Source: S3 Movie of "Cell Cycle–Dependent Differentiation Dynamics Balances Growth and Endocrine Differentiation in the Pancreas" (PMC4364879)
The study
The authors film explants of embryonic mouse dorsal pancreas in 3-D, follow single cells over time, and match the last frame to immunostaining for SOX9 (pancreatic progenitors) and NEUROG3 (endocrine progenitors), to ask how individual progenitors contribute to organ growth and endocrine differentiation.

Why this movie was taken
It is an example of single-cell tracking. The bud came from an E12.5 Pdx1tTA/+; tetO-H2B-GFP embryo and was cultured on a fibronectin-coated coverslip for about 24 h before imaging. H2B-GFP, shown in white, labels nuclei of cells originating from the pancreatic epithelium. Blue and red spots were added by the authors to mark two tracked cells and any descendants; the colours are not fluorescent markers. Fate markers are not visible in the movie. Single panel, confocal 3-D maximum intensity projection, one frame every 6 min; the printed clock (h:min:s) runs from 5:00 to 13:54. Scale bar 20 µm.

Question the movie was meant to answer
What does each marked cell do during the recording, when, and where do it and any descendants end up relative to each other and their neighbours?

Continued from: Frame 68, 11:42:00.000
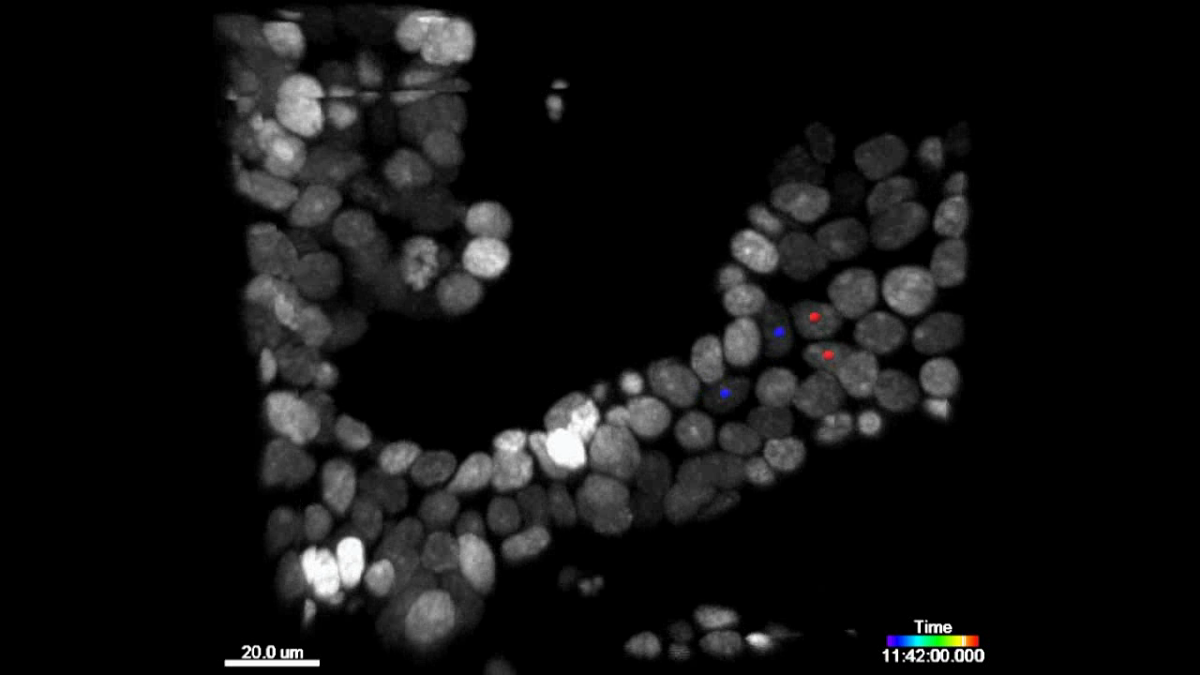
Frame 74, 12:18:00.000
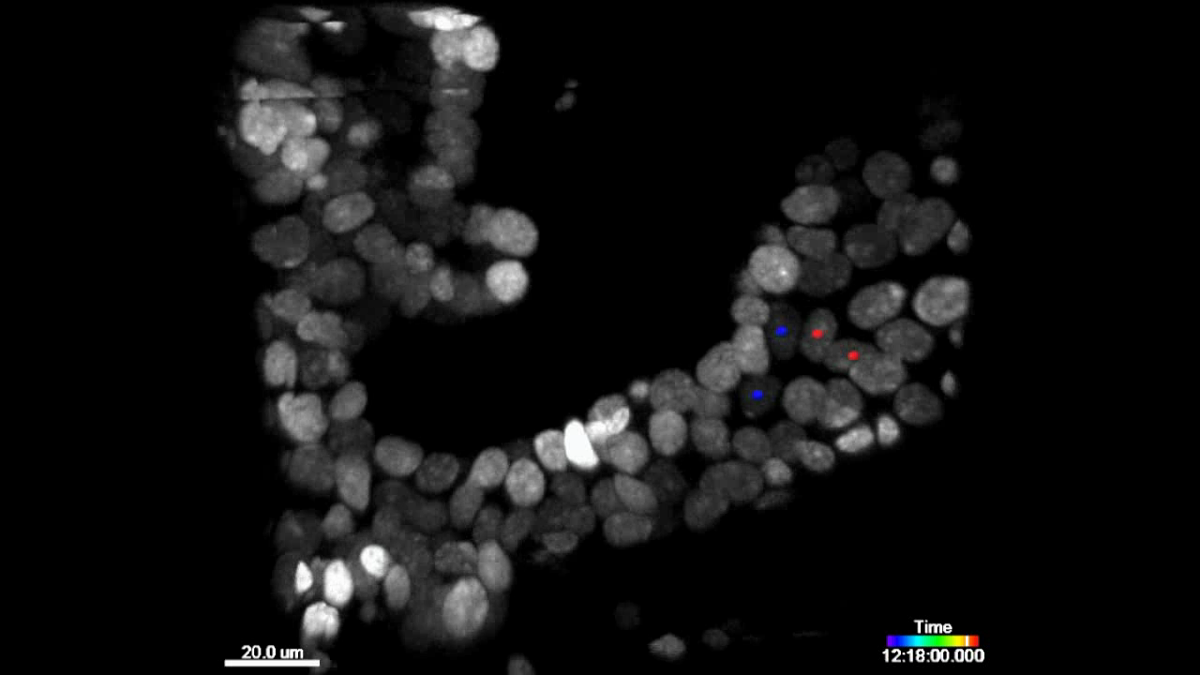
The marked sisters keep rearranging without dividing: all four daughters remain dim and uncondensed, about 2.7 h (later pair) and 4.5 h (first pair) after their mitoses, so probably in G1 or early S.

The first pair has stopped converging and holds at about 7–9 µm, but its axis turns by roughly 40°, mostly after 11:54, until the two sisters and the edge-side daughter of the later pair stand in a row. In the later pair, the stalk-side daughter advances about 7 µm while its sister, held beside the edge cells, barely moves. The gap closes from 17 to 14–15 µm, mainly by 11:54. Nearby nuclei shift about 4–6 µm, so the edge-side daughter is the laggard here, perhaps anchored or hemmed in. It now lies about 8 µm from an unrelated daughter, so the lineages still interleave.

In the neighbouring branch, the clumped nucleus divides: two compact chromosome sets lie about 13 µm apart at 11:54 and then begin to round and decondense. That distance matches the marked cell's separation at anaphase. The bright mid-stalk mass narrows with smooth edges and without splitting, as a squeezed, strongly labelled nucleus or a dying one might. One tiny edge body disappears, possibly cleared or out of the imaged depth.

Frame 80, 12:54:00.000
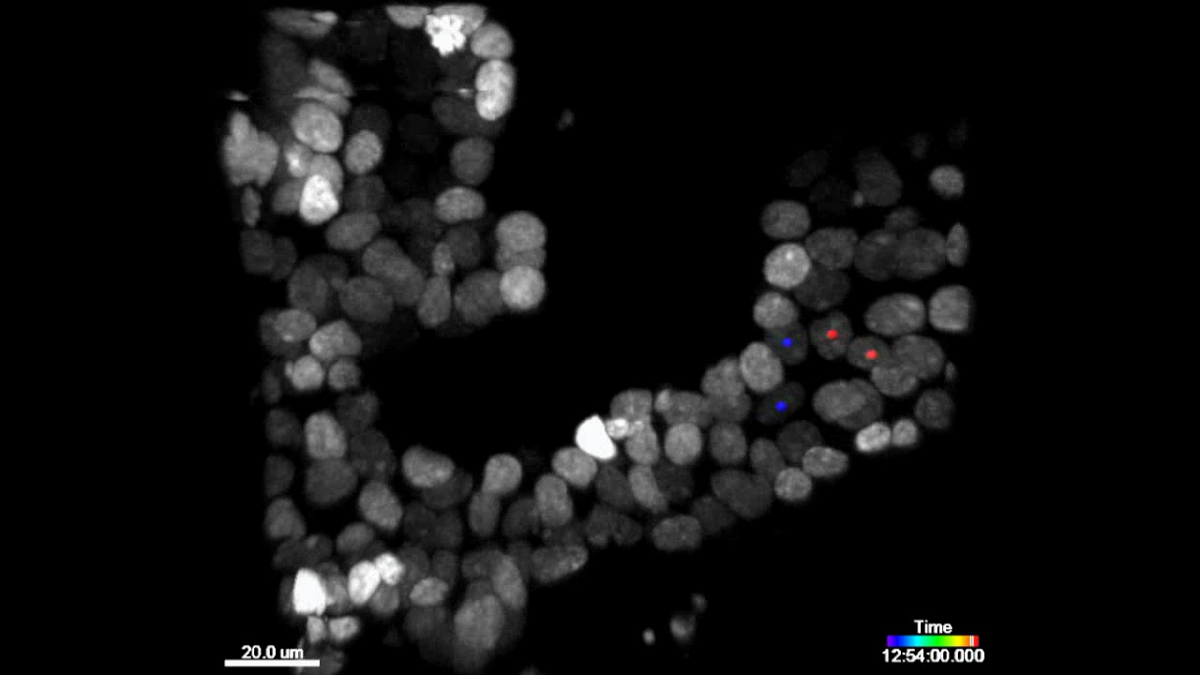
Neither marked lineage divides again. All four daughters keep dim, uncondensed interphase nuclei, now about 3.3 h (later pair) and 5.1 h (first pair) after mitosis, so the long quiet spell fits G1 or S but cannot distinguish cycling progenitors from cells that have left the cycle.

The local rearrangements have slowed. The first pair of sisters stays adjacent at about 8–10 µm, and the later pair holds at about 14 µm. Most nearby nuclei drift about 3 µm outward; the stalk-side later daughter moves nearly 6 µm, while its edge-side sister moves only 2–3, again lagging outward. The gap to its closest unrelated marked cell widens from about 7.5 to 9.5 µm, still less than to its own sister, so the lineages remain neighbours.

In the other branch, one nucleus is a clumped rosette by 12:54, probably prometaphase, and two nuclei at the side tip close the gap between them, with a dimmer one lodged there. The bright stalk mass broadens again without splitting, consistent with a squeezed or dying nucleus.

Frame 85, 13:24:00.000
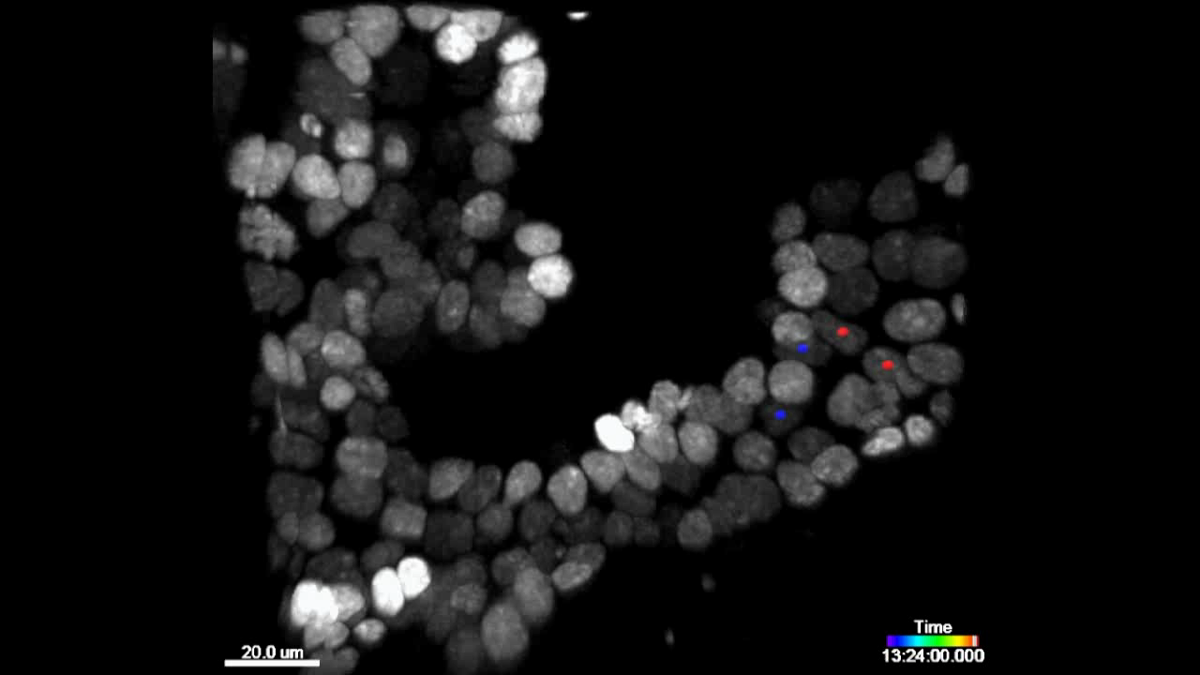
Both marked lineages stay in interphase, about 3.8 h and 5.6 h after their mitoses, while the epithelium loosens both sister pairs slightly. In the later pair, an edge neighbour advances about 7 µm and now appears between the sisters, which move from about 14 to 15 µm apart. The projection cannot show whether it is wedged between them in depth. This time the edge-side daughter keeps pace with the roughly 4 µm outward drift, while its sister lags, weakening my idea that the edge-side cell was anchored. The first pair widens gradually from about 9 to 12 µm, and its edge-side nucleus elongates, probably under crowding. The nearest cells of different lineages remain only 9 µm apart.

Beside the first pair's inner daughter, an unmarked lobe nucleus has turned from mottled at 13:18 to coarse clumps at 13:24, so a close neighbour is entering mitosis, probably in prometaphase, while the tracked cells stay quiet.

In the other branch, the rosette was joined at 13:00 by a ragged bar, probably a second cell's metaphase plate; compact bodies by 13:06 later rounded, consistent with mitosis, though their closeness makes the sisters uncertain. Another nucleus there has coarse, threadlike chromatin, probably prophase or prometaphase. The bright stalk mass still has not split.

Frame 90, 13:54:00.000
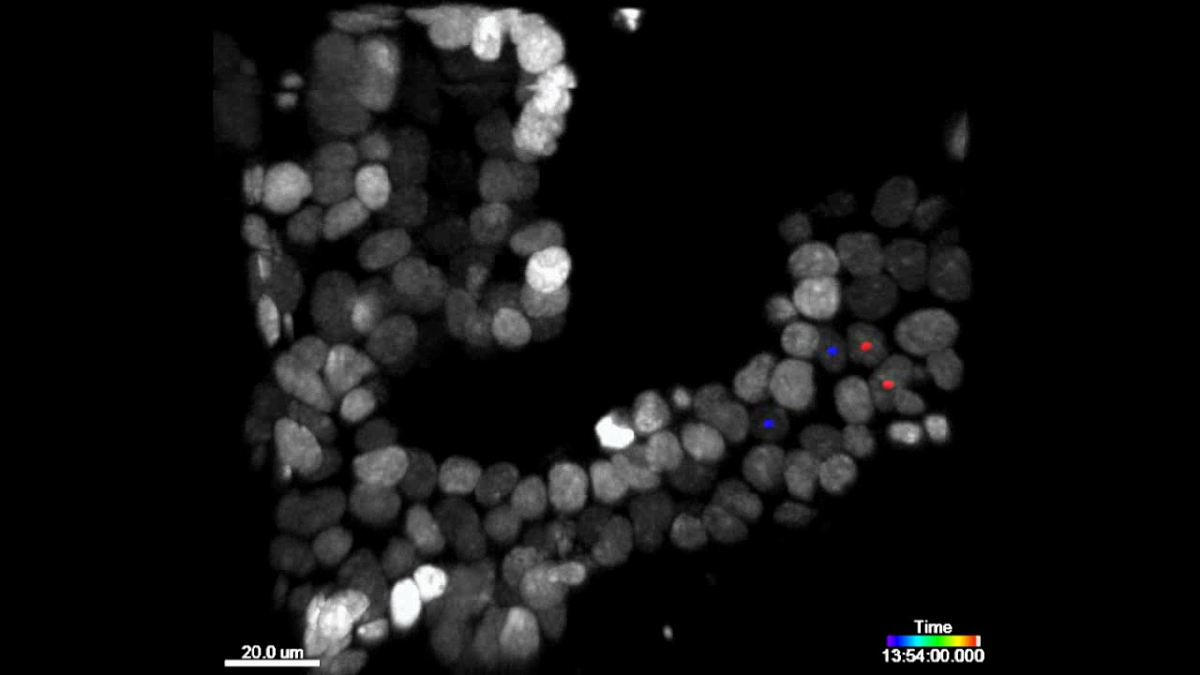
Local rearrangement splits the later sisters while it draws the earlier ones together. The later pair widens from about 15 to 20 µm, its largest gap yet and mostly after 13:36. The edge-side daughter moves about 6 µm deeper into the lobe, faster than its neighbours' roughly 3 µm drift, while its sister slips about 3 µm back toward the stalk. That rules out lasting anchorage of the edge-side cell. It now sits beside a first-pair daughter, about 7 µm away, while the first pair closes from about 12 to 9 µm.

The clumped neighbour of the first pair divides in the same interval: a bar of chromatin at 13:30, two compact sets about 14 µm apart at 13:42, both decondensing by 13:54. One set lands against the inner first-pair daughter, so new cells are inserted directly among the tracked ones and may add to their repacking.

By the end of the recording, each marked cell has divided once. All four daughters remain in interphase, about 6.1 h (first pair) and 4.3 h (later pair) after mitosis. One sister pair stays close and the other is dispersed among unrelated cells. Neither outcome reveals fate, which needs the SOX9/NEUROG3 staining.

In the other branch, the threadlike nucleus disappears by 13:30 and slender bodies follow, suggesting division. The bright stalk mass shrinks after 13:36 into a notched, crescent-like body without visibly splitting, which would suit a dying nucleus or one indented by a neighbour.

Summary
The bud's epithelium enlarges by asynchronous divisions while its cells keep repacking. H2B-GFP marks epithelial chromatin, making interphase, condensation and chromosome separation visible. From 5:00 both marked cells were interphase cells about 21 µm apart where stalk meets lobe. The lobe-side cell was clumped by 7:36, aligned at 7:42 and separated by 7:48; the stalk-side cell was clumped by 9:18 and separated by 9:36, along a roughly perpendicular axis. All four daughters decondensed and stayed in interphase until 13:54.

Mitosis set the initial separations, then unequal movement among crowded neighbours changed them. The first pair parted to about 19 µm, closed abruptly as the stalk-side cell divided beside it, widened, and ended about 9 µm apart. The later pair ended about 20 µm apart, its lobe-side daughter beside the other lineage. Much of the displacement was drift shared by the explant; local exchanges were superimposed on it. Unmarked cells divided at scattered times, clearly in the other branch at 11:54 and next to the first pair at 13:42, with chromosome sets about 13–14 µm apart. Some small bright bodies were probably fragments of dying cells.

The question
This movie answers the division and position question clearly for both marked cells. Each divided once: the lobe-side cell between 7:42 and 7:48, the stalk-side cell between 9:30 and 9:36. Frames at 8:30 and 10:48 show two and then four daughters. At 13:54 the first sisters are close, whereas the later sisters are dispersed, one about 7 µm from an unrelated daughter. Distances are only partly answered, because projection hides depth. No daughter visibly died or divided again. Progenitor or endocrine fate is not answered: neither brightness, position nor 4–6 h of interphase identifies it without SOX9/NEUROG3 staining.

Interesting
1. Sister separation is reversible. The first pair repeatedly parted and approached, so snapshot proximity poorly reports kinship here. One abrupt closing coincided with a neighbour's division, which might make room for exchange. Confidence is high for projected distances, low for the mechanism: nuclei may move within cells that remain in contact. Membrane labelling, 3-D tracking and myosin inhibition could separate nuclear movement from neighbour exchange.

2. The stalk-side cell was dim from the start and its daughters generally stayed the dimmest tracked nuclei. This may reflect inherited low or variegated transgene expression, less Pdx1 promoter activity, or earlier dilution. Confidence is moderate for the pattern, low for its cause. Depth-corrected intensity across many lineages, with PDX1 staining, would test it.

3. An intensely bright nucleus in mid-stalk formed a ragged, plate-like bar from about 8:48 to 9:18, then rounded, broadened and narrowed for hours without visibly splitting, and ended as a notched crescent. It may have divided along the viewing axis with its sister hidden, or failed mitosis and begun to die. Confidence is low, since its signal is saturated and depth is hidden. The original 3-D stacks would show a hidden sister; cleaved caspase-3 and phospho-histone H3 staining, with a live membrane marker, would test death or arrest.

